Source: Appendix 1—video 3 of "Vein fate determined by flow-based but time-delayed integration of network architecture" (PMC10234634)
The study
The authors image networks of the slime mold Physarum polycephalum, either whole or as close-ups of single veins, measure vein radius and internal flow over time, and ask how flow shear rate relates to whether veins grow, shrink or stay stable.

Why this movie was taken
It is one of the close-up recordings, containing vein #C. The network grew between two agar layers and was not perturbed; no treatment is mentioned. Bright field, single panel, no fluorescent marker: grey level is transmitted light. Particles naturally present in the cytoplasm serve as flow tracers for particle image velocimetry. Acquisition repeats 5 frames at 60 ms, then 1 frame at 2.5 s; the longer exposure typically looks like a bright flash. Scale 0.408 µm/pixel in the original (unsure whether it holds for this 720 × 720 file). The printed clock (h:m:s) runs from 0:00:00 to 0:00:31 in the usable part, although close-up recordings lasted about an hour or more.

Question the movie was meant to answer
Does the vein's width change over time, and how does the material inside it move?

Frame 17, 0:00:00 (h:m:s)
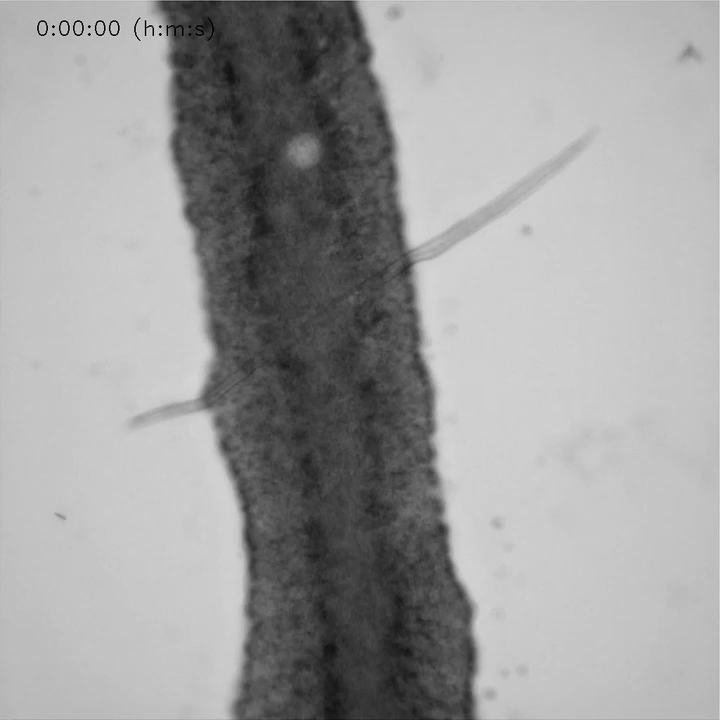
This vein is a tube of one giant multinucleate cell, *Physarum polycephalum*, with no cell walls partitioning its interior. Gel-like ectoplasm forms the tube wall, and fluid endoplasm carrying nuclei, mitochondria, granules and vacuoles fills the core. Other work shows that actin filaments encircling such tubes constrict and relax in peristaltic contractions that drive the streaming (PMC13635908), and reports contraction periods of about one to two and a half minutes in small plasmodia (PMC6478327). Flow here therefore depends on pressure elsewhere in the network as well as on local squeezing. The study asks whether the shear rate that flow exerts on the wall governs vein growth or shrinkage, which takes many minutes. Bursts of 60 ms frames separated by 2.5 s exposures take far longer to record than the half minute on the printed clock, which probably counts playback; each printed second would then cover about nine real ones. The recording should therefore show whole contractions as well as streaming, but may be too short for slow remodelling.

The vein is intact and open: coarse, mottled ectoplasm flanks a finer-grained core, with patchy dark bands along their boundary, probably dense or granule-rich cytoplasm. The outer wall is scalloped, perhaps reflecting membrane infoldings, and the vein's width varies along its length. A pale round body in the core is probably a vacuole; whether it drifts or stays will show if it is suspended in endoplasm or anchored. The fibre crossing the vein is probably foreign. One frame cannot give flow direction or contraction phase.

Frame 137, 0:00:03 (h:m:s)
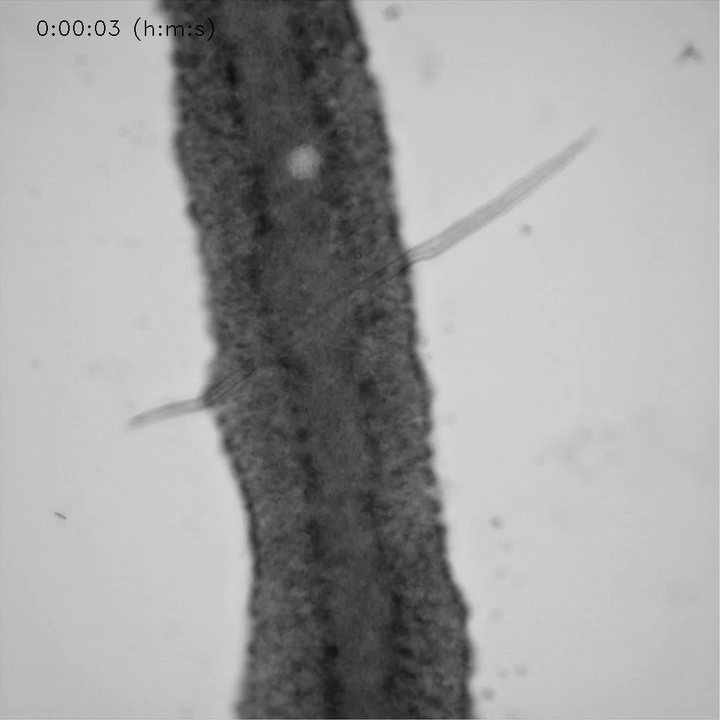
The vein is contracting slightly. Both outer edges have moved inward by 1-2 µm along the whole visible segment, so it has lost about 3 µm of width if the scale holds, while the fibre and background stay put; this is narrowing and not drift. Active actomyosin shortening in the ectoplasm is the likely cause, though passive recoil as pressure falls elsewhere in the network would look similar.

The pale body holds nearly still at first, then slides lengthwise toward the fibre crossing, about 3 µm in all, while nearby dark wall patches hardly shift. So it is not rigidly fixed to the wall. The core's fine grain moves the same way faster: within one burst of 60 ms frames it shifts by about 0.5 µm toward the fibre and onward, at least 3 µm per second, while the wall grain stays still. The endoplasm is therefore streaming inside a gelled wall, and the pale body, which needs many seconds to cover the same few micrometres, probably sits in slow or partly gelled cytoplasm. Other work puts peak Physarum streaming far faster, at around millimetres per second (PMC13635908), so the flow seen here is weak.

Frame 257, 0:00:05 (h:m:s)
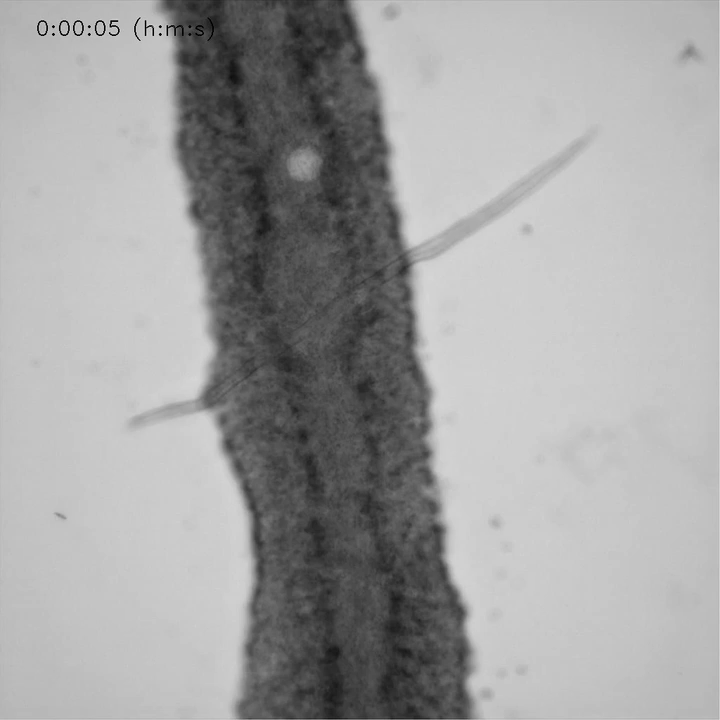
The vein's contraction is slowing. The wall edges move inward by no more than about 1 µm each if the scale holds, half of what they did in the last interval, and hardly at all toward the end. With about nine real seconds behind each printed one, this interval probably covers some 20 s, a good part of a minute-scale actomyosin cycle, so the vein is probably near the end of its contraction.

The pale body keeps creeping toward the fibre crossing, but only by roughly 1-2 µm, slower than before. The body probably sits in slow or partly gelled cytoplasm, so it is a poor gauge of streaming in the channel. The core's own grain also slows: late in the interval it barely shifts within a burst. The stream is therefore probably weakening too, between dark bands that stay in place.

The body and the fibre over the core look crisper, probably from focus or from less moving cytoplasm blurring the view, so this is not evidence of gelation.

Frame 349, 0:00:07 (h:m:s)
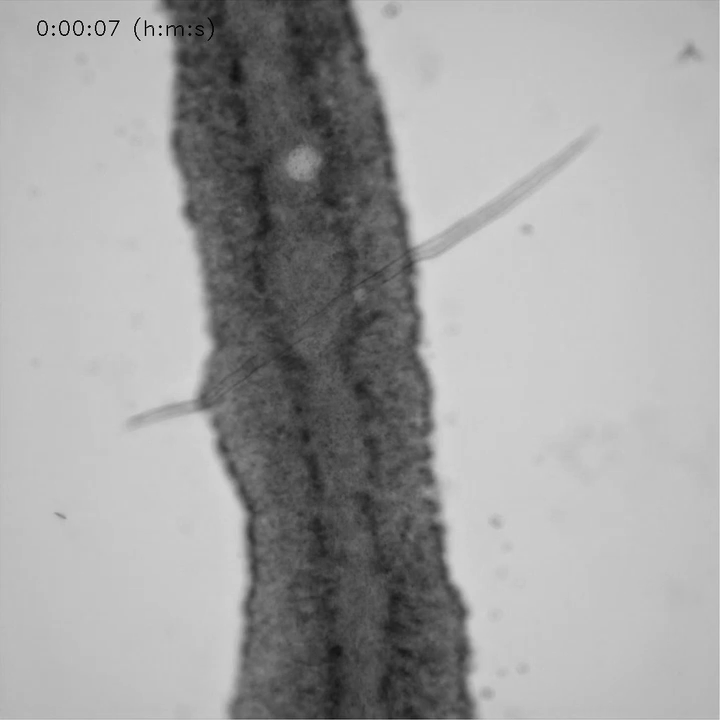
The vein has stopped narrowing and begun to widen, turning at about 0:00:05.5. Near the pale body and the fibre both outer edges move gradually outward, by 1-2 µm each if the scale holds, while at the waist and broad end only the flank with the waist moves, by about 2 µm. The fibre's free ends stay put, so this is not drift. Relaxing actomyosin and cytoplasm pushed in from elsewhere in the network could both produce the widening, and width alone cannot separate them.

The channel does not clearly widen with the outline: beyond the fibre, the dark boundary bands stay in place or shift slightly inward. The ectoplasm therefore appears to be thickening, perhaps by taking up cytoplasm, though vein flattening or a focus change is possible.

The pale body has essentially stalled, and the core's fine grain hardly shifts within a burst, so the stream itself is probably near a standstill as the vein turns. A smaller pale body beside the fibre becomes clearer, probably a vacuole coming into focus.

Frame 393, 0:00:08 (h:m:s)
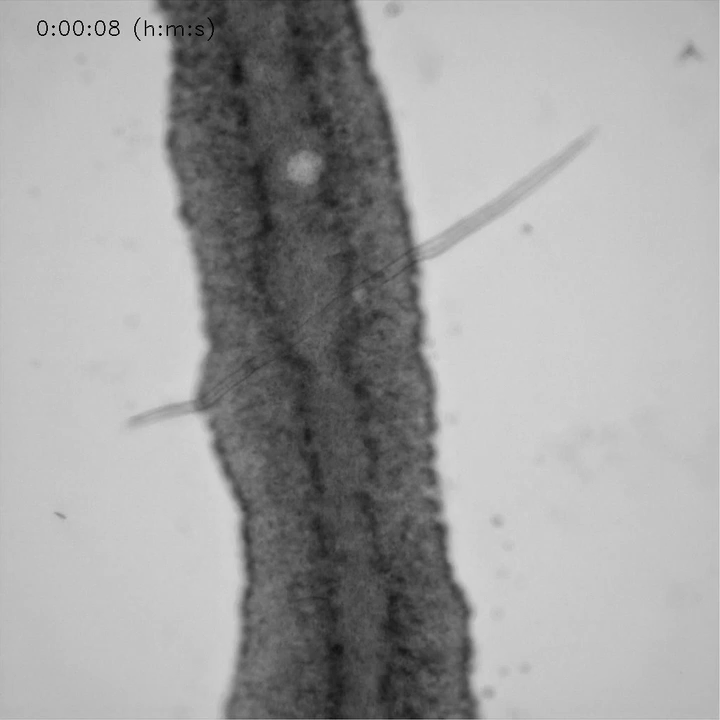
The vein keeps widening, and the widening now extends along the whole visible segment on both sides. Each outer edge moves outward by about 1.2-2 µm if the scale holds, or roughly 3-4 µm of width near the pale body, while the fibre's free ends stay put. This fits actomyosin relaxation while cytoplasm enters from elsewhere in the network, though neither is directly visible. A few percent of width per second would be fast for a minute-scale cycle; with about nine real seconds to each printed one it becomes an ordinary rate, which supports reading the clock as playback time.

The dark bands beside the channel barely separate, and near the fibre one shifts slightly inward. That strengthens the earlier reading that the ectoplasm is broadening rather than the channel, although flattening of the tube remains possible.

The pale body creeps about 1 µm toward the fibre, so its stall was only brief. The core grain shifts little within a burst, so streaming still looks slow.

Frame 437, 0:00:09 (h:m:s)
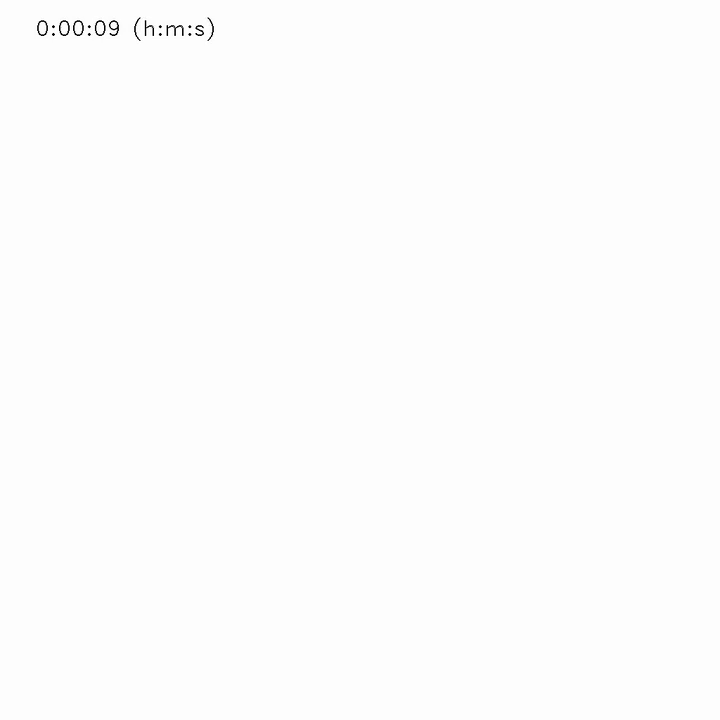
The vein keeps widening at nearly the same pace. Both flanks move outward by about 1-2 µm if the scale holds, near the pale body, along the waist and at the broad end, adding about 3 µm of width before the image whites out. Continued actomyosin relaxation with cytoplasm entering from elsewhere remains the likeliest explanation. The dark bands along the channel stay in place, so the added width still seems to lie in the ectoplasm.

The large pale body first rests, then slides toward the fibre with increasing speed, covering about 4-5 µm, most of it late. The smaller pale body beside the fibre does not move, so it is probably held in gelled ectoplasm. This contrast suggests that cytoplasm carrying the large body is starting to yield or is being dragged by a strengthening stream, although the fine grain does not yet show a faster channel.

The final whiteout is probably the 2.5 s exposure saturating the camera, not a cell event. Such an exposure would not fit within one second of printed time together with the others, which strengthens my doubt that the clock shows real elapsed time.

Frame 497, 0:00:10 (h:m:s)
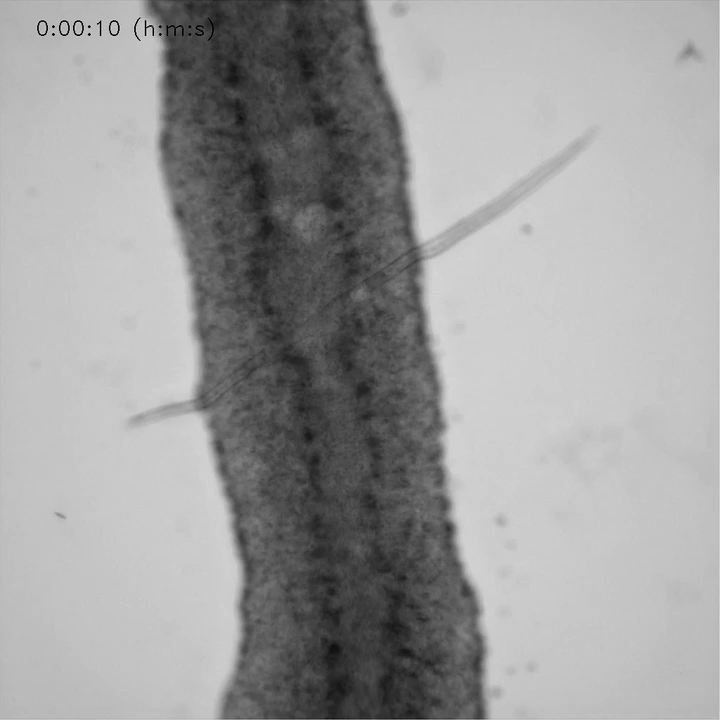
The vein widens by another 2-3 µm if the scale holds and then levels off at its widest so far, about 99 µm near the pale body, while more pale bodies become visible in its core. The broad end swells mainly on the flank opposite the waist, by 2-3 µm, and is the last part to level off. Contractile tension and internal pressure are probably near balance, so this could be a plateau or a turning point.

The large pale body advances about 17 µm toward the fibre. It moves between bursts and hardly within them, as a steady slow drift sampled in bursts would, so the apparent steps are not pulsed flow. Other pale bodies, probably vacuoles, appear upstream of it, and one catches up to lie beside it. They are probably carried by endoplasm streaming toward the fibre at a few micrometres per second, although changes in focus or their identity could mislead.

The small body beside the fibre and the dark bands stay put, consistent with gelled ectoplasm. The large body's continued travel weakens my earlier view that it lies outside the stream; it may ride in a slow marginal layer.

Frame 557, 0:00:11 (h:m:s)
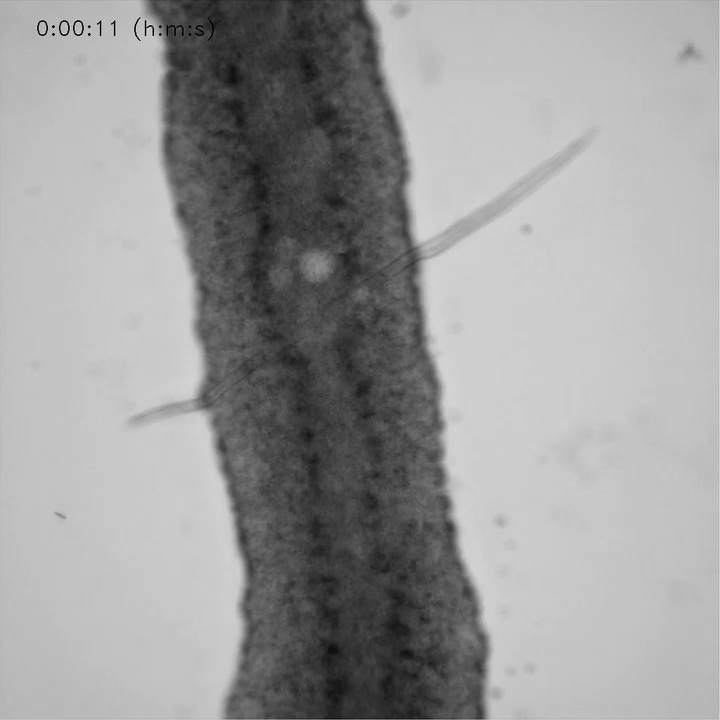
The vein passes its widest point and starts to narrow, while cytoplasm still carries a loose group of probable vacuoles toward the fibre. Near the large body and at the fibre both flanks draw in by about 1 µm or less each if the scale holds, so the segment loses nearly 2 µm; at the broad end one flank pulls in while the other still bulges, so the net width there holds. The broad end thus lags slightly, as it would if contraction or pressure travelled along the vein. Resuming actomyosin tension or falling pressure elsewhere could both explain the turn.

The large pale body advances about 19 µm in all, slowing to a stop at the end. Smaller pale bodies come to lie beside it and move the same way, which strengthens the case for shared transport. A broader pale patch farther upstream stays nearly put, so not every pale area is moving with the stream, as I had suggested. The channel narrows just ahead; steady flow should speed up there, so the late slowing may reflect a weakening pressure difference or local drag.

The body now looks rounder and sharper, more likely because it has moved into focus than because it has swollen. The small body beside the fibre and the dark bands stay anchored.

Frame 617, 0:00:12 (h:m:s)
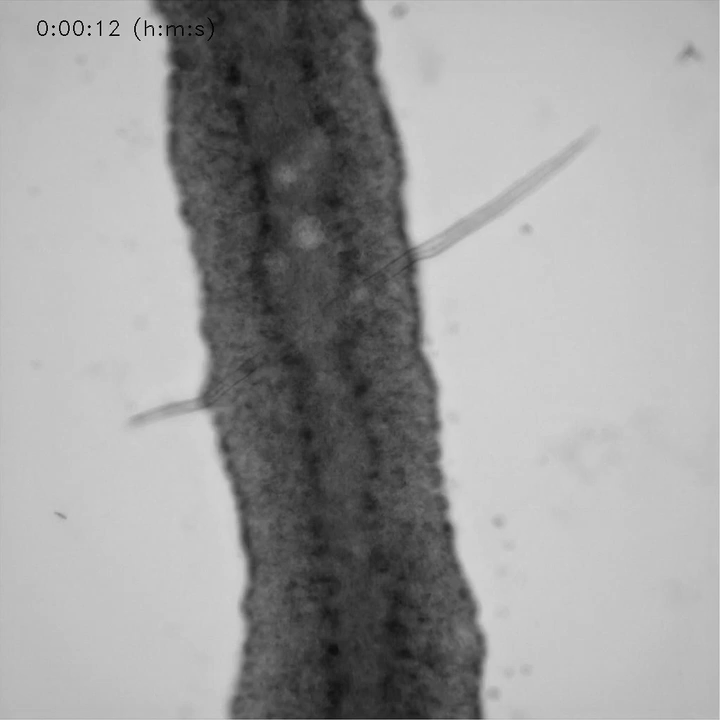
Endoplasm in the vein has reversed: the probable vacuoles now travel away from the fibre crossing, back the way they came. The large body stops, then moves off over about 12 µm if the scale holds. One smaller neighbour covers about twice that, while another, close to the channel margin, moves only about half as far or less. These differences suggest layers shearing past one another, though the bodies' depths are unknown. Such back-and-forth shuttle streaming is well known in *Physarum*. My last note listed drag for the late slowing; deceleration before reversal now fits better. The turn comes about one printed second, perhaps ten real seconds, after the vein was widest.

The vein also narrows by about 3-4 µm, both outer edges moving inward by 1-2 µm, while the fibre stays put, so the plateau was a turning point. Renewed actomyosin contraction probably contributes, but the pressure difference reversing the flow may arise elsewhere in the network, and pressure loss there could also let this vein recoil. The dark bands scarcely move, so the ectoplasm appears to lose the width it gained.

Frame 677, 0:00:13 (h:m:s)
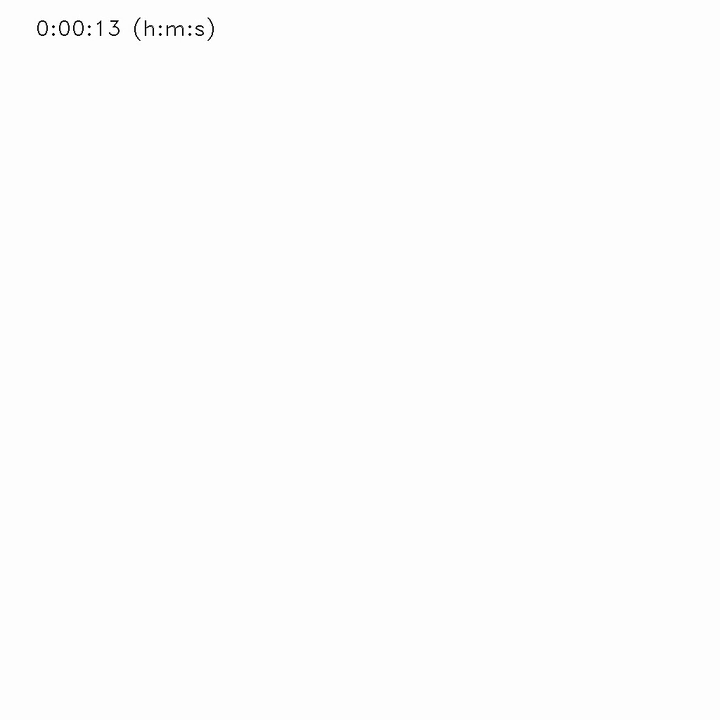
Endoplasm keeps streaming away from the fibre crossing, now carrying the probable vacuoles much farther than in the last interval, so the reversal is sustained over several bursts. The large body covers about 43 µm if the scale holds, slowing and sliding toward one channel margin at the end. The smaller neighbour ahead of it moves faster while it can be followed, then leaves the view. With bursts about 3 s apart, both move at only about 5-7 µm per second, slow for *Physarum*. By contrast, pale bodies along both channel margins stay put, as do the dark bands. This contrast is what fluid sheared between gelled walls should show, although the bodies' depths are unknown. The marginal body I described as moving half as far is either now held or was a different body.

The vein contracts steadily meanwhile: both flanks draw in by 1-2 µm all along the segment, about 3 µm of width. Local squeezing therefore accompanies this outflow and may help drive it, although pressure elsewhere in the network probably sets its direction.

The closing whiteout is the long exposure, so it says nothing about the cell.

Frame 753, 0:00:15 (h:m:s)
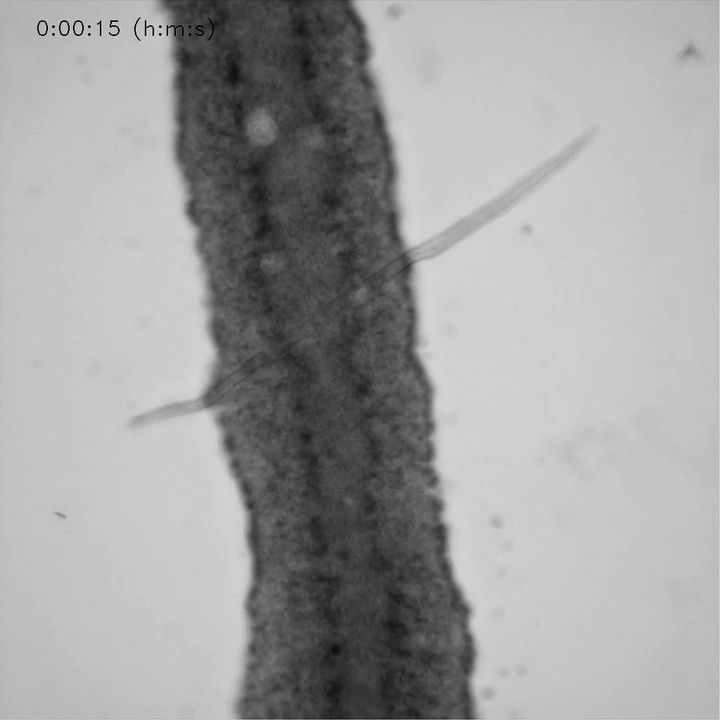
The vein keeps contracting at a steady pace. Both flanks draw in by 1-2 µm along the whole segment, so it loses nearly 3 µm of width if the scale holds. Actomyosin contraction or a gradual loss of internal pressure would fit.

The large probable vacuole finishes its run with a last 6 µm or so, partly sideways, and then almost stops, a sharp contrast with the last interval; its fainter neighbours stay put. It can be followed between the whiteouts as it slows, so it is very probably the same body. It now lies against the dark band at the channel margin, where it may have lodged in slow or gelled cytoplasm.

The stream itself has not stopped. The core's fine grain changes within a single burst, a fraction of a second, more than it did while the vacuoles were running, while the wall grain is unchanged. Endoplasm therefore remains mobile, probably faster than before, and the stalled body gauges only the margin. The grain changes too much between frames to give a clear direction, so no second reversal is established.

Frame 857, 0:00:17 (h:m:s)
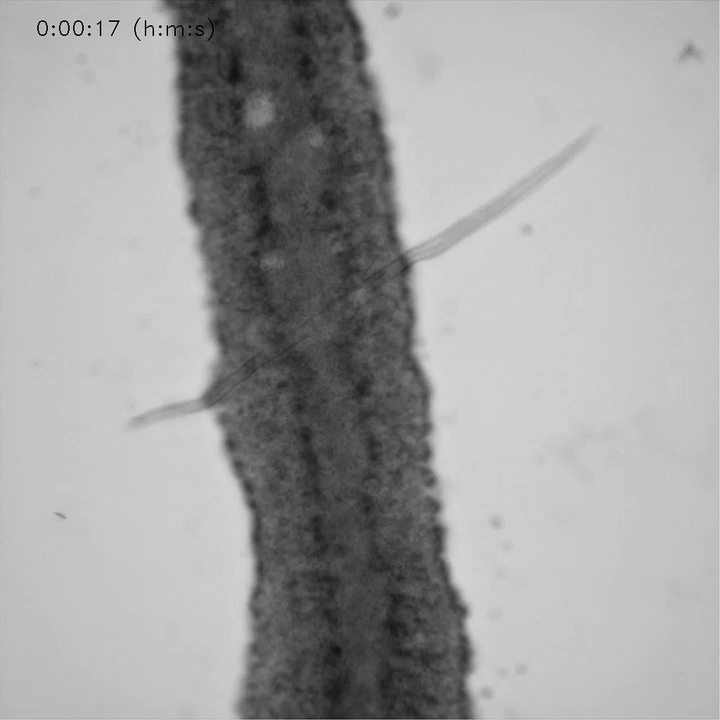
The vein continues to contract gently, and the large probable vacuole again moves away from the fibre crossing. Both flanks draw in by roughly 1 µm if the scale holds, while the fibre's free ends stay put. The dark bands keep their spacing, so the lost width again comes from the ectoplasm and not from the channel. Actomyosin shortening would do this, but falling internal pressure remains possible.

The large body barely moves at first, then covers about 3 µm, mostly in the second half. My suggestion that it had lodged therefore looks wrong, or the hold was brief; slow marginal cytoplasm still fits. Its direction matches the earlier reversed flow, and no second reversal is visible. The nearby smaller body and those by the channel margin and fibre stay put, so they are probably held in gelled ectoplasm. The core grain rearranges even within a burst, so the stream runs faster than this body, but without revealing its speed.

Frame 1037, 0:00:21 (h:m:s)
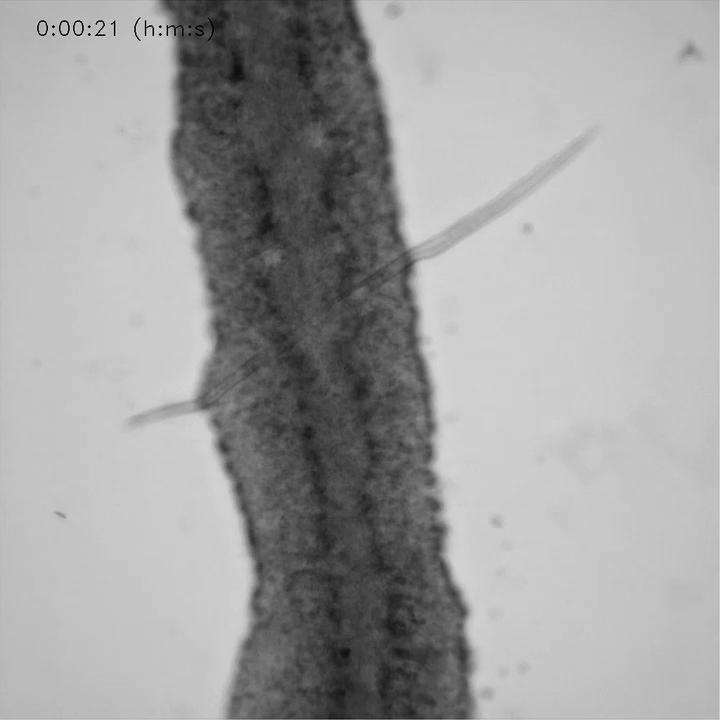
The vein finishes its contraction, holds at its narrowest around 0:00:18-0:00:19, about 86 µm near the fibre if the scale holds, and then turns to widening. At the broad end the flank with the waist bulges by about 3 µm; elsewhere both edges move out by only about 1 µm or less over the interval, mostly late. The gentle contraction in my last two notes has therefore ended. Actomyosin relaxation with cytoplasm entering from elsewhere would again explain this.

The channel does not widen: its dark bands hold position or edge inward by 1-3 µm beyond the fibre. The swelling is again in the ectoplasm, which also looks paler there, as it might if it were taking up fluid endoplasm or the tube were flattening.

The stream carries the large vacuole away early in the interval, while the vein is near its narrowest. It moves on from the channel margin, covers roughly 30 µm between two bursts, and passes out of view on the side away from the fibre, so it neither sank out of focus nor burst. The outflow away from the fibre thus lasted to about 0:00:18. Smaller bodies at the channel margins stay put, as expected in gelled cytoplasm. Without the large tracer, the flow direction at the end of the interval is unresolved.

